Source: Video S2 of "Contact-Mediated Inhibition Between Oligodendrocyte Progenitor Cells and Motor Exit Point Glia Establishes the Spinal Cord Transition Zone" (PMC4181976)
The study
The authors film glial cells in living, anaesthetised zebrafish embryos around the motor exit point, where motor axons leave the spinal cord, to learn how glia of the central and peripheral nervous systems are arranged there.

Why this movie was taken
It follows sox10-expressing cells near developing motor nerves after neural crest migration has ended. The embryo is Tg(sox10:eos), with no treatment stated: sox10 regulatory sequences drive fluorescent Eos in neural crest and in central and peripheral glial lineages. It is shown in greyscale. Two panels appear to show the same view: left with a magenta dot on one tracked cell, right without annotation. The caption also mentions a lateral view and a view digitally turned 90 degrees into an optical cross-section; which one these panels show is unsure. Spinning disc confocal z-stacks, one every 5 min; the clock (h:min) runs from 00:00 to 11:25, an excerpt of a 24-h recording. The embryo's age at 00:00 is not stated for the movie. No scale bar is visible.

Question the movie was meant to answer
Where is the marked sox10-expressing cell relative to the spinal cord and motor nerve over time, and do its position and shape change?

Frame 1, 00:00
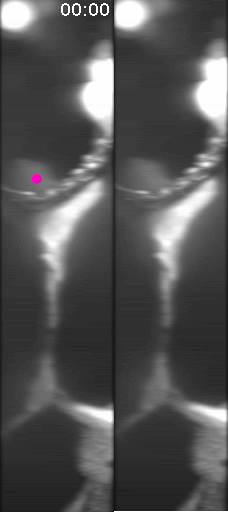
Motor axons leave the spinal cord through the motor exit point, a small gap at the cord's edge, and join the peripheral nerve. Glia divide the territory: in other work, oligodendrocyte-lineage cells stay inside the cord, neural crest-derived Schwann cells cover the nerve outside, and spinal cord-derived motor exit point (MEP) glia ensheath the motor root between them (PMC6190867). sox10-driven Eos reports all of these, so a labelled cell's identity must be inferred from its position, shape and history. With crest migration over, following one cell can test whether glia near the exit point stay on their own side of the boundary or cross it.

At the start, the tracked cell is a dim, broad, rounded body just inside the ventral spinal cord. The thin, beaded, curved line beneath it follows the cord's edge and is probably a layer of longitudinal fibres seen end-on. The cell's weak signal could mean recent or low sox10 promoter activity, and no long process is evident. Just outside, a brightly labelled sleeve runs along the cord's ventrolateral side and narrows ventrally onto the nerve; it probably contains dorsal root ganglion cells as well as Schwann cells. The intensely bright cells farther dorsally, at the cord's lateral margin, are of uncertain identity. The geometry fits the rotated cross-section, so signals at different depths along the cord overlap. The tracked cell is near the nerve but apparently separate from its peripheral glia.

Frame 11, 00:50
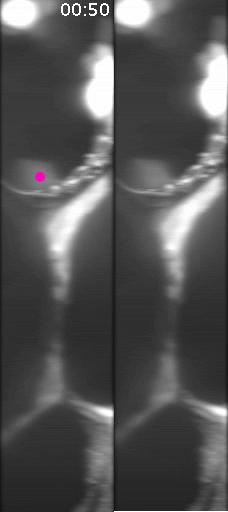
The tracked cell is still holding its place inside the ventral cord. Its body remains dim and broad, with no clear process across the beaded line. Its slight displacement matches that of the neighbouring tissue, so it is probably growth or drift rather than migration. At this stage, nothing shows it leaving the cord, and its lineage remains open.

The peripheral glia are more active, at least at their surface. Small side projections on the sleeve's narrowing part persist through about 00:25, then are gone by about 00:35, leaving a smoother outline. The sleeve's ventral tip also becomes shorter and blunter, widening the weakly labelled stretch before the next glial signal. These cells are probably withdrawing and remodelling exploratory processes along the nerve, although a process leaving this optical section would look similar. Strong sox10:Eos signal therefore covers only the nerve's proximal part.

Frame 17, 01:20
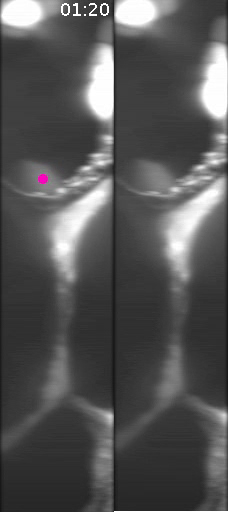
The tracked cell stays inside the ventral cord, but its outline is changing subtly. Its broad, flat-topped body becomes more slanted, with its lateral side tapering toward the beaded line. This could be early polarisation toward the cord edge, or only a changing optical slice through a soft-edged cell. Its small lateral shift does not exceed that of the nerve, so it shows no independent migration, and no process crosses the line. Its signal also remains dim, leaving its lineage open.

Outside, the peripheral glia keep remodelling. A compact bright spot where the sleeve narrows enlarges by about 00:55 and persists, probably where cytoplasm or a cell body has thickened. The sleeve's strongly labelled tip holds its length until about 01:10, then thins and dims, while a faint, beaded strand becomes clearer across the gap. Thin glial processes therefore probably link the proximal and distal glia along the nerve, so weak signal there need not mean bare axons.

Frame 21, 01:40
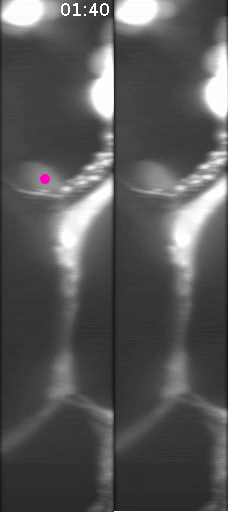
The tracked cell remains inside the ventral cord, and its shape argues against steady polarisation: the slanted, tapered outline noted at 01:20 gives way to a fuller dome by about 01:35. I would therefore treat that taper as a transient shape change or a changing optical slice. The cell's small lateral shift again goes with the nerve's, and no process crosses the beaded line, so this is still a stationary cell of unresolved lineage.

Outside, the peripheral glia reverse part of their earlier withdrawal. From about 01:30 the bright thickening in the sleeve grows larger, small projections reappear on its medial side just below, and stronger signal reaches further down the nerve, joining a smoother thin strand to the distal glia. Cytoplasm or a process is probably advancing along the axons, although a shifting section could contribute. At the cord's lateral margin, the intensely bright cell becomes more compact, exposing a dimmer neighbour dorsally, perhaps through local rearrangement.

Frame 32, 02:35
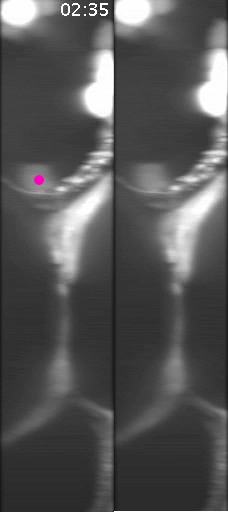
The tracked cell remains inside the ventral cord, now with a narrower, boxier profile: its dome shrinks by about 02:00 and its top looks flat from about 02:10. It may be rounding up or pulling in its flanks, but the flat top could simply reflect the coarse resolution of a rotated stack. Its small medial shift matches that of the cord's edge and nerve, and no process crosses the beaded line, so independent migration is still unsupported.

The peripheral glia again redistribute along the nerve. The ventral extension noted at 01:40 is temporary: it persists to about 01:50, then withdraws, leaving a blunt end by about 02:25 and a small bead on a thin strand by 02:35. Meanwhile the compact thickening disperses and the proximal sleeve broadens medially, probably as cytoplasm moves back toward the cord. A faint line also emerges just outside the cord edge from about 02:15, perhaps a thin peripheral glial process or a first process from the tracked cell. The surviving strand suggests that proximal and distal glia remain linked.

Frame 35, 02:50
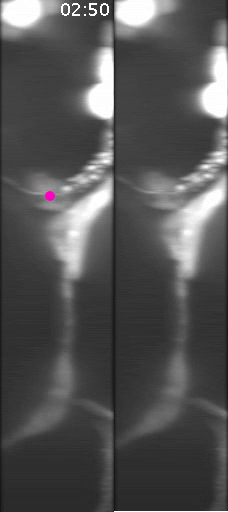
The tracked cell is probably starting to leave the spinal cord. At 02:40 its dim body is a rounded dome inside the ventral cord; by 02:45 it leans laterally toward the beaded line while signal strengthens just outside, and by 02:50 the inner part is lower and a broader, brighter lens lies beneath the line. The inner signal falls by about a third in these ten minutes as the outer signal rises by about half, and the dark gap between them fills in at the lateral side. Cytoplasm, and perhaps the cell body, is therefore probably squeezing through the exit point, while the cord edge and nerve show only a small lateral drift. The tracking dot now sits at the boundary, but that is the authors' placement, and a peripheral cell thickening there remains possible.

The faint outer line seen at 02:35 may have been this cell's leading process. An outward-moving cell would fit a CNS-derived glial lineage, although its identity remains unproven. The nearby peripheral sleeve stays largely in place, with a new bright spot by 02:50. Farther down the nerve, a swelling appears on the medial branch just past the branch point from 02:35 and enlarges, probably a glial cell body arriving along that branch.

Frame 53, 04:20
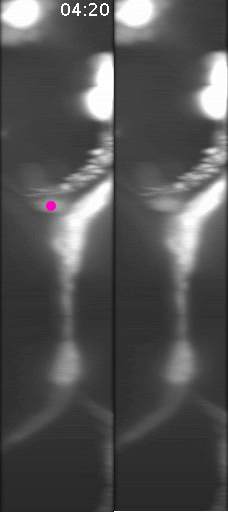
The tracked cell has probably moved its body out through the motor exit point, in two pushes with a partial return between them. Signal drains from the inner dome into the outer lens until about 03:00; then the dome refills by 03:30 while the lens weakens, as if the cell slipped back. From 03:35 the inner part empties again and is nearly gone by 04:20, leaving a compact body just outside, beside the proximal nerve. Inner and outer signals rise and fall oppositely, the cord edge itself stays nearly level, and around 03:35 to 04:10 a bright neck joins them across the edge. One cell squeezing through a narrow gap explains this better than swelling of a separate peripheral cell, and supports a CNS origin. In other work, MEP glia leave the cord this way at about 50 hours of development (PMC7886336). From about 03:40 a much dimmer haze is visible medially inside the cord as the bright dome drains, probably another cell.

The proximal sleeve narrows medially by 04:20, perhaps making room. Farther down, the swelling on the medial branch reaches the branch point by about 03:10 and disperses by 03:25. The distal glial cell above it then gathers into a bright ovoid from 04:05 to 04:20. It may be repositioning its body or rounding before division; no division is visible yet.

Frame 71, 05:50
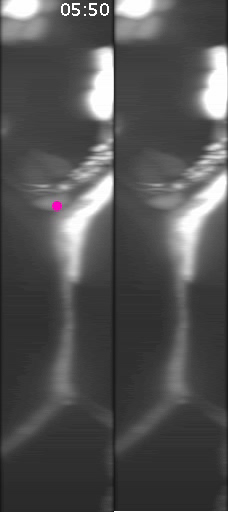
The tracked cell has probably paused just outside the motor exit point: its lens-shaped body stays beneath the cord edge beside the proximal nerve, changing little in size or position. The bright neck that joined it to the cord is gone, and a darker gap separates it from the edge. Inside, the dim medial haze persists, and from about 04:25 a second faint arch spreads lateral to it, the two filling into a broad dome by 05:50. This signal starts at less than half the brightness of the tracked cell's former inner body and grows without matching loss from the outer lens, so it is probably one or two other sox10-expressing cells moving into view or increasing reporter expression. It appears after the tracked cell's signal has drained, so it does not weaken the case for crossing.

The distal glial cell's ovoid ends abruptly: at 04:25 its outline breaks up, and by 04:35 to 04:45 a slender upper segment and a thicker lower one lie in line along the nerve. After about 15 to 20 minutes of rounding, this is consistent with a division along the nerve, although two daughters are not resolved and rapid stretching would look similar. By 05:05 the signal forms a smooth taper above the branch point. The proximal sleeve's brief ventral extension around 04:25 to 04:45 withdraws to a blunt end, but a smoother, thin strand bridges to the distal cell, suggesting continuous glial coverage.

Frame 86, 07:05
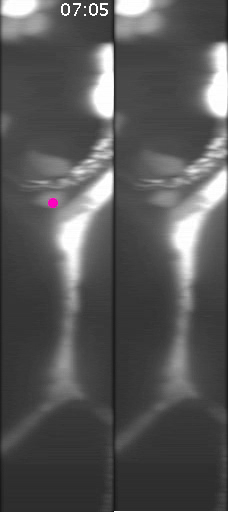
The tracked cell is still paused just outside the motor exit point, while label redistributes in the peripheral sleeve beside it. Its body becomes slightly shorter and more compact, and its small dorsal shift is close to that of the cord edge, so it shows no clear migration along the nerve.

Inside the cord, the dim dome condenses into a brighter, better-defined wedge by 06:50 to 07:05 while the outer body persists behind a dark gap. This strengthens the reading of separate sox10-expressing cells on the two sides of the edge.

The proximal sleeve changes most. From about 06:30 its strongest signal gathers into a bulge farther down the nerve, and by 06:50 a sharp, slanting border at the bend separates this bright segment from a dimmer stretch beside the tracked cell. The stretch stays clearly labelled, so the nerve is probably not uncovered; a boundary between two peripheral cells, or cytoplasm moving distally, could explain it. The blunt tip meanwhile becomes a longer, beaded taper. Whether the tracked cell influences any of this is unknown. The distal glial cell spreads into a broad foot over the branch point.

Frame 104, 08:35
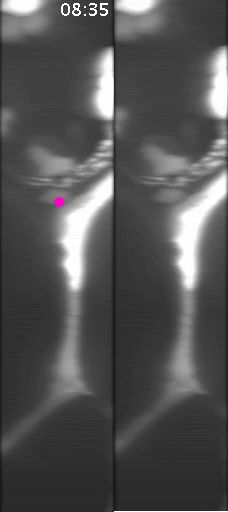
The tracked cell stays parked just outside the motor exit point while bright label spreads back along the sleeve beside it. Its lens-shaped body stays compact but grows dimmer, and its lateral shift of a few pixels is shared with the cord edge and distal nerve, so it shows no clear migration along the axons.

The proximal sleeve changes fastest between about 07:35 and 07:50. A pointed medial process appears at 07:20 and is withdrawn by 07:35; strong signal then fills the sleeve down to a blunt distal end, with a scalloped medial edge, and the strand beyond loses its beads. Cytoplasm has probably spread along the axons. The dim stretch beside the tracked cell also brightens again, so the dimming noted at 07:05 was temporary.

Inside the cord, the second cell keeps brightening and its wedge becomes angular, with a blunt dorsomedial extension by 08:20 to 08:35. It is probably polarising or extending a process, still on its own side of the edge. Farther dorsolaterally in the cord, another faint, rounded cell becomes visible from about 08:15.

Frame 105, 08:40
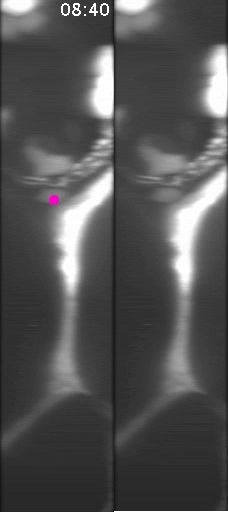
The tracked cell remains settled just outside the motor exit point. Its compact, lens-shaped body keeps its size and its place between the cord edge and the proximal nerve. In these five minutes the cell, the cord edge, the upper nerve and the branch point all shift medially together by nearly the same amount. This is probably a small movement of the whole embryo or specimen rather than migration or growth, and the tracking dot's movement should be read the same way.

The peripheral sleeve keeps its bright label. In its lower part the medial scallop becomes rounder and the distal end tapers slightly, probably through minor redistribution of cytoplasm, though one frame cannot establish a trend. The second cell keeps its angular shape inside the cord, with no visible process across the edge. The two sox10-expressing cells therefore still look separate, one on each side of the boundary.

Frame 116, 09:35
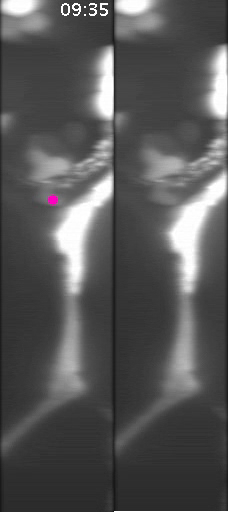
The tracked cell keeps its place outside the motor exit point but is probably reshaping there. Its smooth lens holds until about 09:10; by 09:25 to 09:35 it is dimmer and irregular, with faint signal reaching up to the cord edge and a blunt extension toward the proximal nerve. It may be probing both surfaces, although a changing optical slice could look similar. Inside the cord, the second cell brightens further, its dorsomedial lobe enlarges and its outline becomes more notched, consistent with continued process extension. A fainter dome now shows above it, probably another cell overlapping in this view.

The sleeve dims at its bend again from 08:50, leaving two bright segments joined by a thin bridge at 09:10, then partly refills. Because the same bend showed a sharp border around 06:50 to 07:25, the sleeve probably contains at least two peripheral cells whose ends meet there. The lower segment's medial bulge then grows as its distal part narrows, suggesting cytoplasm moving back toward the cord. Farther down, the distal glial cell's body thickens along the nerve above the branch point, with no visible division.

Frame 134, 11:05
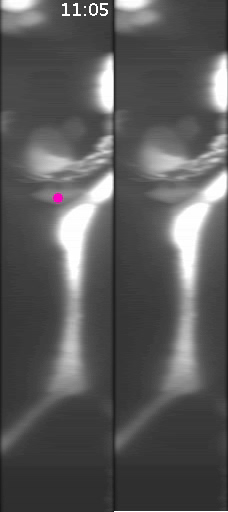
The tracked cell stays just outside the motor exit point and spreads along the cord's edge. Its irregular body becomes a flat spindle, with a pointed medial end clear by 10:35 and a faint lateral end approaching the proximal nerve by 11:05. It is probably extending processes toward the axons rather than migrating along them, since its slight shift is shared with the cord edge. Contact cannot be resolved in this rotated view.

The second cell, inside the cord, stays as a bright, compact wedge against the edge; its dorsomedial lobe shortens and its notches fill in, so the extension noted at 09:35 was partly temporary. The fainter dome above it becomes larger and clearer, with a sharp step in brightness between the two, so it is probably another sox10-expressing cell overlapping in this view. The faint rounded cell farther dorsolaterally also brightens. More cord cells are thus becoming visible, and none visibly crosses.

The proximal sleeve's lower part dims by 09:50 to 10:05, refills by 10:20, and briefly bears medial projections at 10:35. By 11:05 its bend has thinned again, separating two bright segments close to the tracked cell's lateral end. This recurrence supports a junction between two peripheral cells; whether the tracked cell influences it is unknown. The distal glial cell keeps its broad foot, with no visible division.

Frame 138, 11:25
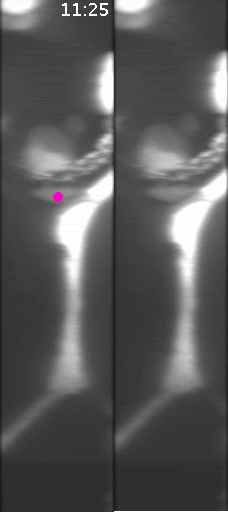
The tracked cell ends the excerpt still outside the motor exit point, keeping its flat spindle shape between the cord's edge and the proximal nerve. Its faint lateral end still reaches toward the nerve, and its slight dorsal shift is shared with neighbouring tissue, so it is holding its place rather than migrating along the axons.

The peripheral glia remain active beside it. The sleeve's bend stays thin, and by 11:15 the upper segment has a pointed medial corner facing the tracked cell, perhaps a small process. The lower segment becomes notched below its bulge from 11:15, probably as cytoplasm or processes redistribute. Inside the cord, the bright second cell keeps its wedge against the edge beneath the fainter dome, with no process visible across it.

Overall, the cell's outside position and change from compact lens to spindle are well supported. Its exit from the cord between about 02:45 and 04:20 is also supported, by the reciprocal transfer of signal and the neck across the edge. The bright cell now inside developed later from much dimmer signal, so it does not undercut that exit; the exited cell's glial subtype remains unproven here.

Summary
Motor axons cross the spinal cord's edge at the motor exit point, where central and peripheral glia meet. sox10-driven Eos labels both lineages, so position and history must distinguish them. At 00:00 the tracked cell is a dim, rounded body in the ventral cord, and it stays there until about 02:40. Its signal then passes outward in two pushes, to about 03:00 and again from 03:35, with a partial return between; a bright neck spans the edge, and by 04:20 a compact body lies outside beside the nerve, so the cell has very probably squeezed out. It stays there as a lens until about 09:10, then flattens into a spindle reaching toward the nerve by 11:05 to 11:25. Much dimmer signal inside the cord, visible from about 03:40, brightens into a second sox10-expressing cell that changes shape without visibly crossing; fainter cord cells appear near it from about 08:15. The peripheral sleeve, probably Schwann and ganglion cells, repeatedly redistributes its label. The weakly labelled gap along the nerve at 00:00 is bridged by a continuous strand at 05:50, which is thicker by 11:25.

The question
The movie largely answers this. The dot-marked cell lies inside the ventral cord at 00:00 and 01:40, and just outside, between cord edge and proximal nerve, at 05:50, 08:40 and 11:25. It does not migrate down the nerve. Its shape changes from a broad dome to an hourglass across the edge, a compact lens, then a flat spindle. The crossing, about 02:45 to 04:20, is well supported: inner and outer signals change reciprocally and are joined by a neck, while the cord edge stays nearly level. The inside signal that persists is less than half as bright and brightens only later, so it is probably other cells. In other work, MEP glia leave the cord at about 50 hours and stay on the motor root (PMC7886336), which this behaviour fits; glial subtype and contact with axons remain unproven here.

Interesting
1. The inner cell brightens against the cord edge and forms an angular extension around 08:35 to 09:35, never visibly crossing while the outer cell is parked opposite. In other work, oligodendrocyte progenitors retract their processes on touching MEP glia and leave the cord when MEP glia are ablated (PMC6190867). The outer cell might restrain this one in the same way; I am unsure, because its lineage is unknown and no contact is seen. An olig2 reporter with membrane labelling of both cells would test this.

2. The sleeve thins or dims repeatedly at one bend, around 06:50 to 07:25, at 09:10 and again at 11:05 to 11:25, near the outer cell. Two peripheral cells probably meet there (moderate confidence); influence from the outer cell is a guess. Mosaic membrane labelling, or photoconverting single Eos-expressing cells, would locate the junction.

3. A swelling travels up the medial nerve branch to the branch point from 02:35 to about 03:10. The distal glial cell above it then gathers into an ovoid from 04:05 to 04:20, breaks up at 04:25 and lies as two segments in line by 04:35 to 04:45. It may be dividing or only stretching its body (low confidence, since daughters are not resolved). Nuclear and membrane reporters would separate these.

